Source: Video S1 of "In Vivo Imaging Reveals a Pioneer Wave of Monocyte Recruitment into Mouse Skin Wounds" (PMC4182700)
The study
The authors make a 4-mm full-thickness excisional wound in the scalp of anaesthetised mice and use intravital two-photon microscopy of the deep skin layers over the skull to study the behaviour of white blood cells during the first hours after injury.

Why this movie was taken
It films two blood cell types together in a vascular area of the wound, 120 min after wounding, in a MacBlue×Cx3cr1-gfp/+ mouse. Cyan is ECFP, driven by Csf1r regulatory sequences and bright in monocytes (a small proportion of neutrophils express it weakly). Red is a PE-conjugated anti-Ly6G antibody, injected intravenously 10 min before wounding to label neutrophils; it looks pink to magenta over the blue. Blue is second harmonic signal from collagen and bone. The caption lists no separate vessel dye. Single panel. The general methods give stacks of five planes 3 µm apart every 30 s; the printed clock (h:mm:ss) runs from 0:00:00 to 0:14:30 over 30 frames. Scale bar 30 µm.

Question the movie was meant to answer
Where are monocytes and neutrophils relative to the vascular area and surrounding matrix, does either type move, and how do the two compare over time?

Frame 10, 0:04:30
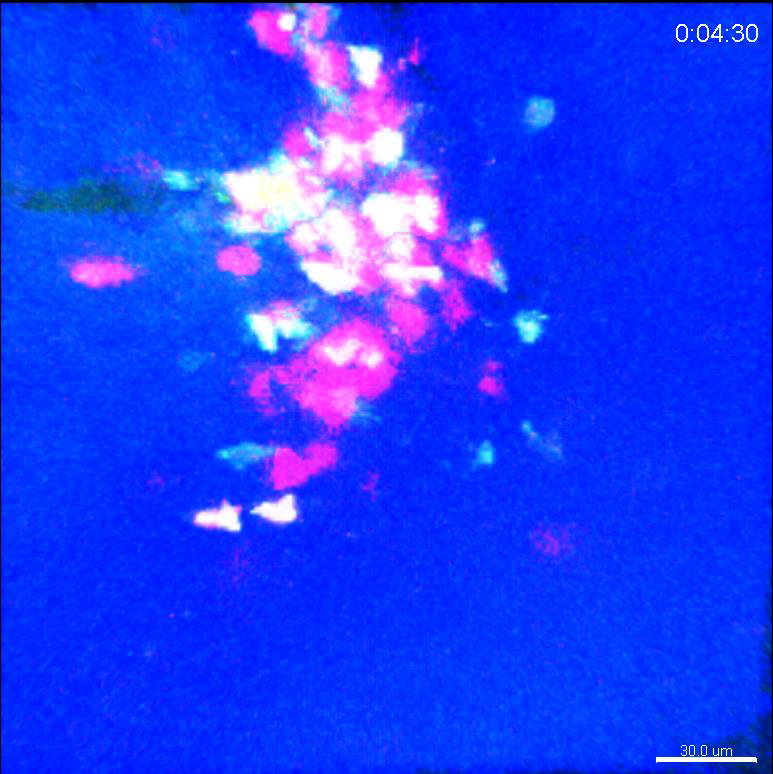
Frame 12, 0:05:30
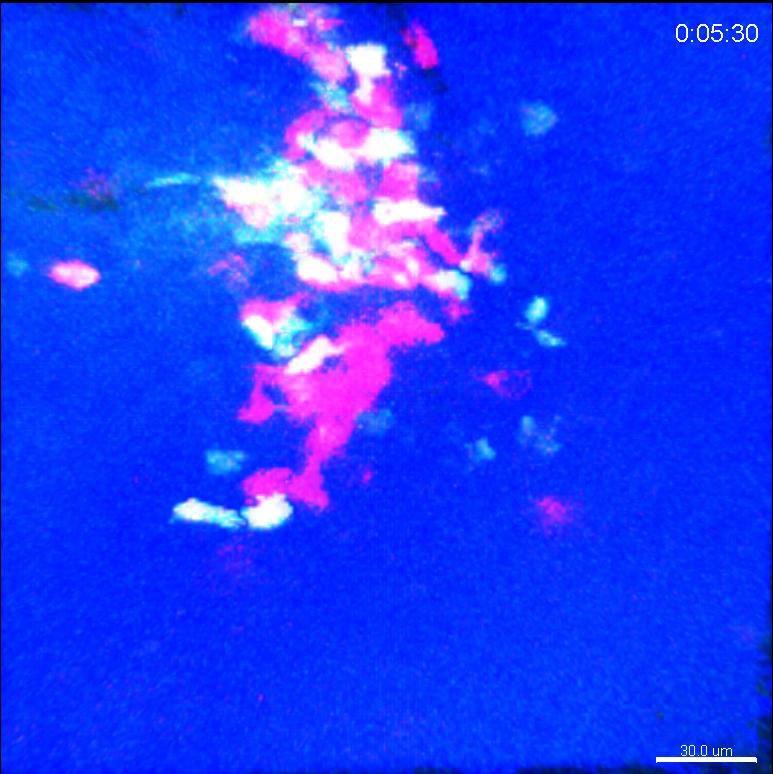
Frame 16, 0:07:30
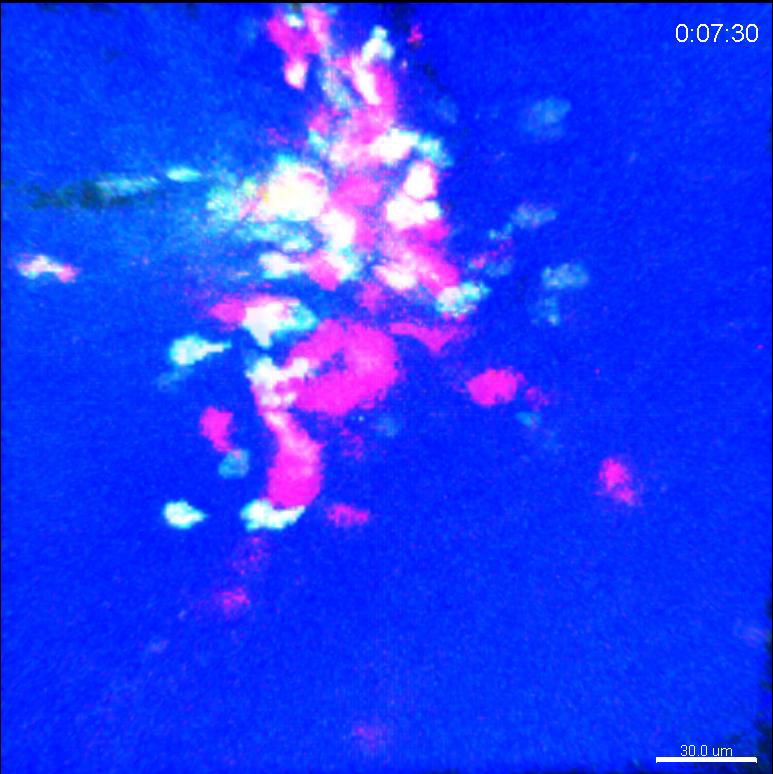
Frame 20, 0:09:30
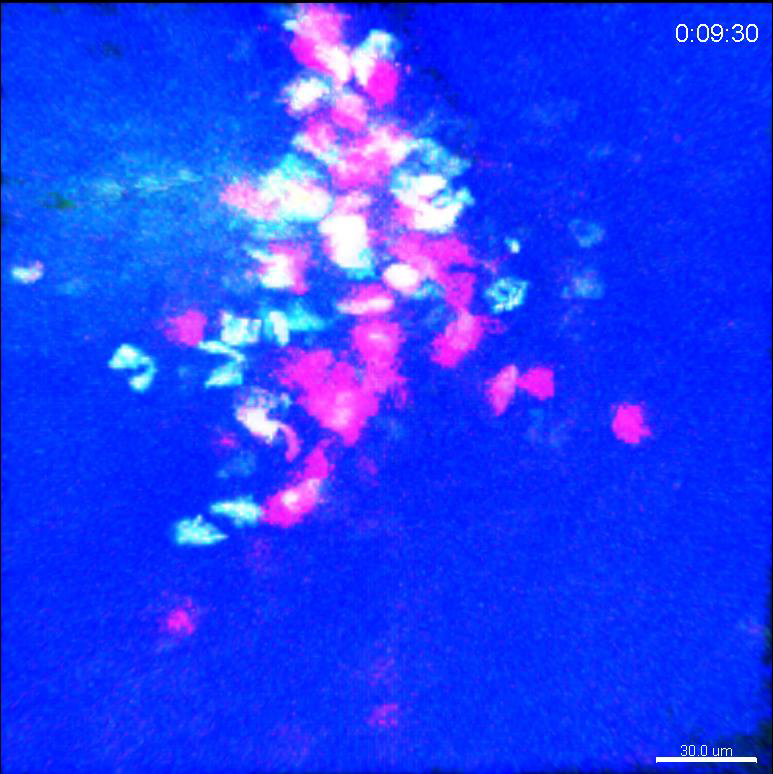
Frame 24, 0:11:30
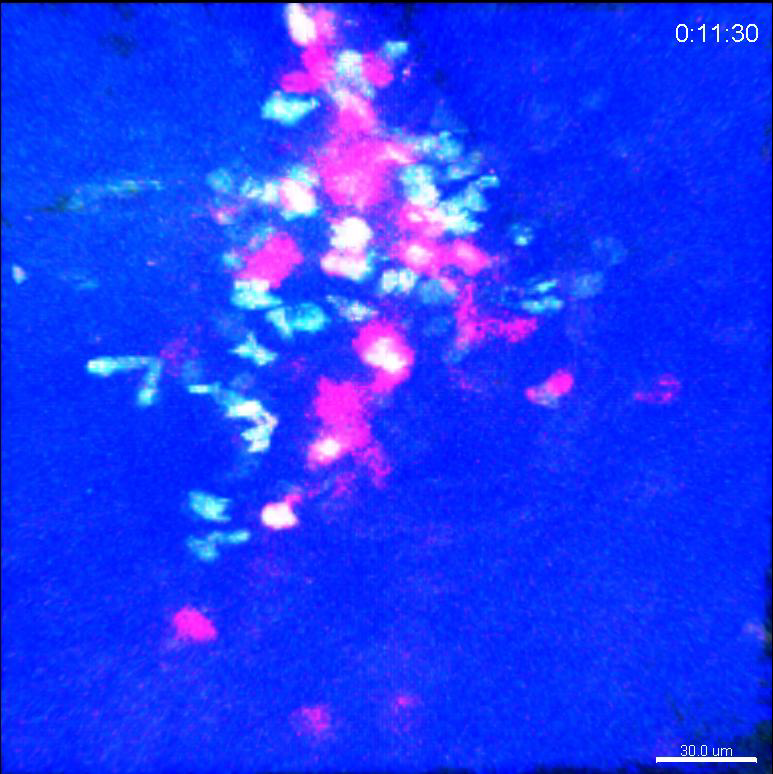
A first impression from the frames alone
A mixed leukocyte mass resolves into a Ly6G-rich axis with separate monocytes along both sides. Seen: early frames show a saturated mass in which ECFP and Ly6G overlap almost everywhere. From about frame 20, and clearly by frames 27-30, a narrow Ly6G-rich axis remains and discrete ECFP cells lie along both flanks. Inference: monocytes may leave this vascular site more readily while neutrophils are retained in or along the vessel, or the two types may follow different tissue cues. This is unexpected against the classical order, in which neutrophils enter tissue before monocytes. A slow depth shift that reveals a different layer is the main rival, because the matrix texture also changes late.

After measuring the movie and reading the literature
Monocyte signal spreads out around a neutrophil-rich strip
In one 15-minute wound movie the monocyte signal ends up farther from a neutrophil-rich strip than it began, but individual cells could not be followed out of the crowd, so whether monocytes leave while neutrophils stay, or the imaged layer changes, is undecided.

The needed tests, single depth planes and a vessel label, do not exist for this movie, and following cells out of the crowd failed: of 39 central monocyte-reporter cells counted at the start of three windows, 6 were followed to the end and 1 had moved more than 10 µm from the axis. The cause is therefore untested.

What is seen is a redistribution of signal in one field. About two hours after a scalp wound, monocyte-reporter signal moves on average from 16 to 23 µm from the Ly6G axis, while corrected Ly6G signal stays near 12-13 µm. Thresholding every frame to equal area gives the same growth, from 3.4 to 11.7 µm. The sorting is incomplete: overlap halves but stays about twice a shifted null, and some offset exists from frame 1.

The "mixed" start is overstated. Isolated monocyte-reporter cells also carry red, and 9 of 20 tracks that begin white end cyan. White often means an overexposed reporter cell.

The first reader's main rival was a depth shift. The matrix does change: early texture is lost by frame 17 and a new one is in place by about 25. But the gap between types is flat or shrinks in frames 11-24, while the layer changes, and rises before it; the later rise has an interval touching zero. That timing speaks against depth as the sole cause. Other results speak for it: late on, central cells disappear without a flank gain, cells dim, and 38 of 41 flank cells in the last third were first detected in the flank, which broken links would also give.

Do monocytes leave more readily? Flank signal rises for both types by frames 16-20, 70% for the reporter and 49% for Ly6G, and the authors draw both leaving in Fig. 3a. Outward steps do not differ by type. That test is weak, finding clear exit in only one of three epochs of Video S2. Per-track displacement even favoured red cells, though red is contaminated. Neutrophil retention remains possible but unshown; no other movie labels neutrophils.

The source reports joint exit, not the growing gap, and its figure stops at 10.3 min. A neutrophil core with surrounding monocytes is already known at skin infection and liver burns (PMC9691900). What is left as new is a similar layout along a presumed wound vessel, in one field. I put joint spreading with a farther monocyte reach at about 45%, layer change with dimming 30%, specific neutrophil retention 20% and colour display alone 5%.

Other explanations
Layer change plus dimming, about 30%. For: different matrix by f17-25; central ECFP lost at f26-30 without flank gain; ECFP dims; most flank cells first appear in the flank. Against: the gap is flat or falls in f11-24, exactly while texture changes, and rises on either side; equal-area thresholds give the same rise. This lowered my first estimate.

Monocytes leave while neutrophils are specifically retained, about 20%. For: red mean distance flat while ECFP rises; late red far area falls back. Against: outward step per 30 s is alike: cyan +0.45±0.22, +0.10±0.19, +0.14±0.15 µm; red-only +0.26±0.20, +0.19±0.19, +0.19±0.21 µm; Fig. 3a draws neutrophils leaving. The step test is weak: in Video S2, where exit is visible, it finds -0.12±0.15, +0.20±0.12 and +0.51±0.10, so clear in 1 of 3 epochs.

Colour display alone (saturation, crosstalk), about 5%. It explains much of the white-to-cyan turn (9 of 20 tracks) but not the gap after unmixing.

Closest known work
Nearest: PMC4182700 (source, opened), same field and joint egress of both types. Left as new: only that ECFP signal becomes farther from the Ly6G axis than Ly6G signal, in one field, cause unknown.
PMC9691900 (opened, passages): neutrophils inside and monocytes surrounding a S. aureus skin infection, and monocytes surrounding a liver burn. Same: neutrophil-core, monocyte-surround layout. Differs: infection or injury focus rather than a vessel axis within 15 min.
PMC11971313 (opened, passages): dual-colour imaging of both types in contact dermatitis; the passages show no vessel-centred sorting.
PMC9672103, PMC6456621 (not opened, openings): neutrophil extravasation hotspots.
PMC4259483 (correction to source): unavailable.

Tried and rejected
- Layer change as chief cause (my first draft): demoted, because the gap is flat or falls during f11-24 when the texture changes.
- Fixed-threshold dimming as the cause of the gap: rejected by equal-area thresholds.
- Red-green overlap as proof of mixed cell types: rejected; isolated ECFP cells carry red, 9 of 20 white-start tracks turn cyan.
- Proof by tracking: failed; 6 of 39 central cells followed to the end over f1-10, f11-20 and f20-30; backtracks merge onto shared ancestors.
- Per-track lateral change: ECFP +0.64±0.42, red +2.18±0.44 µm. This goes against neutrophil retention, but red blobs include ECFP crosstalk, so neither used nor hidden.
- First bottom-cell follow used wrong coordinates, redone. The ECFP mean distance printed in a check is in pixels; a check replaces it.
- Blue channel is saturated, so matrix texture was taken from the green background.

